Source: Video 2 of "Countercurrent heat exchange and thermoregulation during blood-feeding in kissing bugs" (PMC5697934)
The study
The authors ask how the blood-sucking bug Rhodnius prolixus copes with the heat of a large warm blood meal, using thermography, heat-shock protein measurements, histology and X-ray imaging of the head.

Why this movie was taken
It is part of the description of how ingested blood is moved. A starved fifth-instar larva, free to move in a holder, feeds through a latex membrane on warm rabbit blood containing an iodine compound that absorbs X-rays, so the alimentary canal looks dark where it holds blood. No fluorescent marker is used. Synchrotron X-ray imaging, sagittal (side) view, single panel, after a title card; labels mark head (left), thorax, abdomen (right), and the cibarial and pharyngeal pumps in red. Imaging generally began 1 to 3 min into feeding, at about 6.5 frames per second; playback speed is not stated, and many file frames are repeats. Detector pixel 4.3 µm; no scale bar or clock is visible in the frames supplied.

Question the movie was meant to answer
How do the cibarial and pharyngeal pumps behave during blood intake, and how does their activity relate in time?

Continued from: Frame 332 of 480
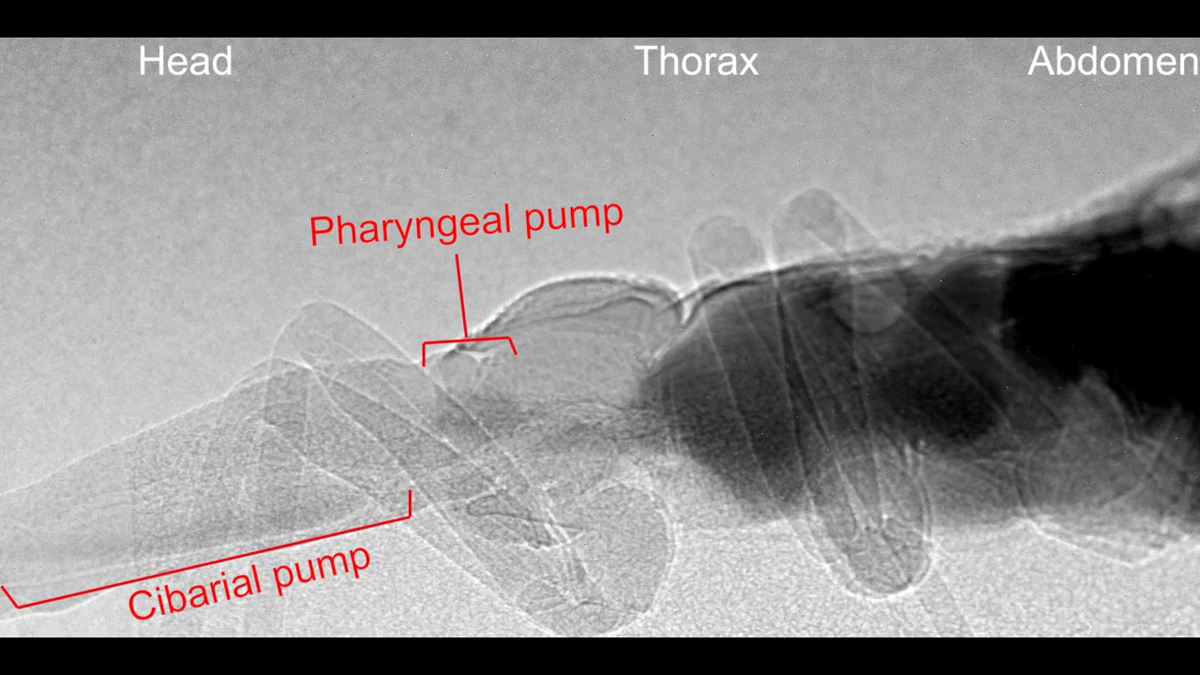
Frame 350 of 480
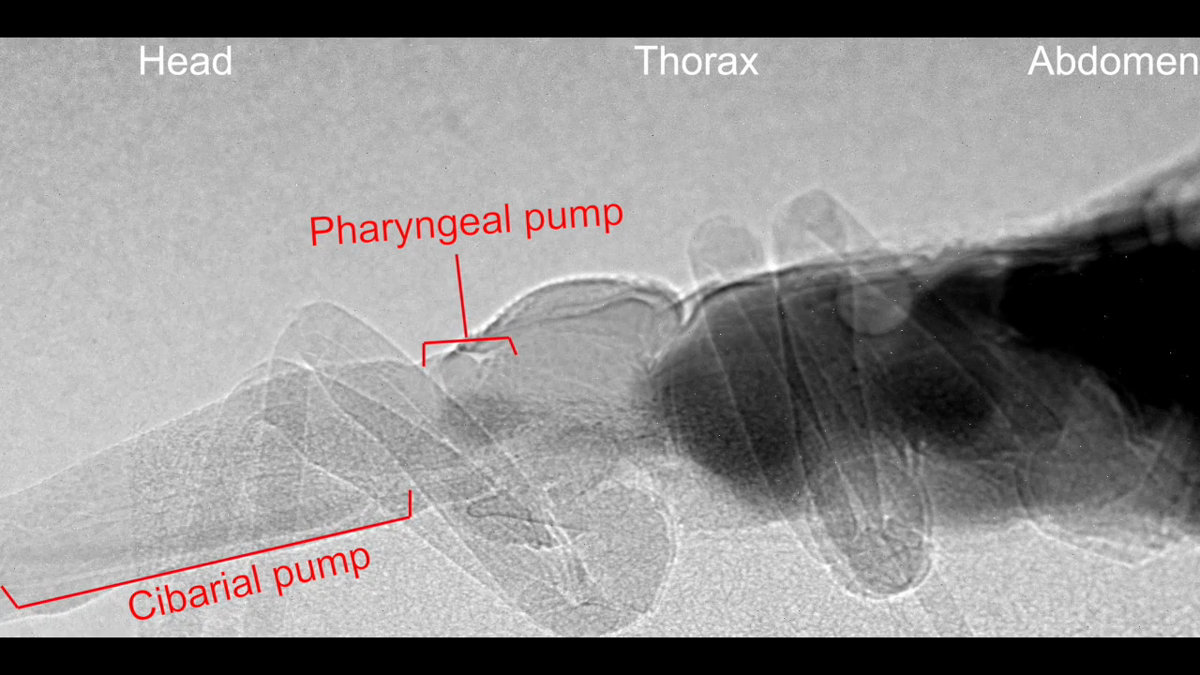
The pumps make one full handover in this interval. The cibarial pump drains from about three-quarters full to its palest. At that point (frames 342–345) the pharyngeal pump re-forms its densest load, with the thin dark track again linking it to the rear of the cibarium and the oesophageal strand and front lip of the thoracic midgut at or near their darkest. In the next image the cibarium is completely full and the pharyngeal entrance has cleared. At the end the cibarium is about half drained, while the pharynx holds a moderate load toward its rear.

This sequence supports a relay: cibarial emptying and pharyngeal loading coincide, and cibarial filling coincides with pharyngeal clearing. The moderate pharyngeal load at the half-drained stage shows that the exchange is not complete, so both chambers can hold some blood at once. It is the same stroke as in earlier passes of the recording, so it gives detail and not a new repeat.

The thoracic midgut's core begins to fade while the upper part of the gut nearer the abdomen darkens, which again suggests slow movement of stored blood by the gut wall.

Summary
A feeding *Rhodnius* larva draws blood up its stylets with the cibarial pump, which passes it back through the pharyngeal pump and narrow oesophagus to a distensible midgut. From other work, dilator muscles open each chamber and wall recoil empties it; here only blood content is visible.

Frames up to 153 are a title card. At frame 154 the abdominal gut is nearly opaque and a midgut sac in the thorax is loaded, so much blood had been swallowed earlier. The recording then consists of only nine different images, about 1.4 s at 6.5 per second, replayed eight times to the end (frame 480). In one pass (frames 154–194) the cibarium empties (159–163), fills (164–168), empties over three images (169–182), fills (183–186) and empties again (187–194). The pharyngeal entrance is darkest at 159–163 and 178–182, when the cibarium is pale. The front lip of the thoracic midgut darkens with each cibarial emptying. The head stays almost still.

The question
Largely answered for one short sequence. Both pumps fill and empty repeatedly, and the cibarium gives the clearer signal. They work mainly in opposite phase: the pharyngeal entrance loads as the cibarium empties and clears as it refills, with a dark track between them at the strongest handover (frames 178–182). This supports a relay. The exchange is partial, because some blood remains in the pharynx when the cibarium is full, and in the last emptying (frames 192–194) the pharyngeal load lies farther back. Full cibarial loads come four images apart, about 0.6 s or 1.6 strokes per second, but this rests on two fillings, and strokes faster than about 3 per second would be misread at this sampling. The lag is shorter than can be resolved. A longer dorsal recording from the same study, which does not replay, gives a similar apparent cibarial rate and weakly supports the opposite phase. In mosquitoes, pharyngeal strokes follow cibarial ones by 10–30% of a cycle (PMC5861067).

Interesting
1. Two speeds of movement appear in the midgut. Its front lip changes with every cibarial stroke, while its upper part near the abdomen darkens steadily and the thoracic core fades across the whole pass. Gut-wall contraction could redistribute the meal during feeding. I am fairly sure of the changes, less of the cause. Longer recording before and after blocking gut muscle would test it.

2. The cibarium fills in one image and empties over two or three. Fast suction and slower delivery could reflect a strong dilator working against a narrow outlet. My confidence is low, because undersampling could create this shape. Imaging at 50 or more frames per second would settle it.

3. The pharynx, oesophagus and midgut front darken in the same image as the cibarium empties. The pharynx might act largely as a passage filled by cibarial pressure and not as an independent pump, with backflow down the stylets prevented by a closure such as the check valve described in sap-feeding bugs (PMC12484689). My confidence is low to moderate. Recordings from both dilator muscles during high-speed imaging would show whether the pharynx is driven actively.

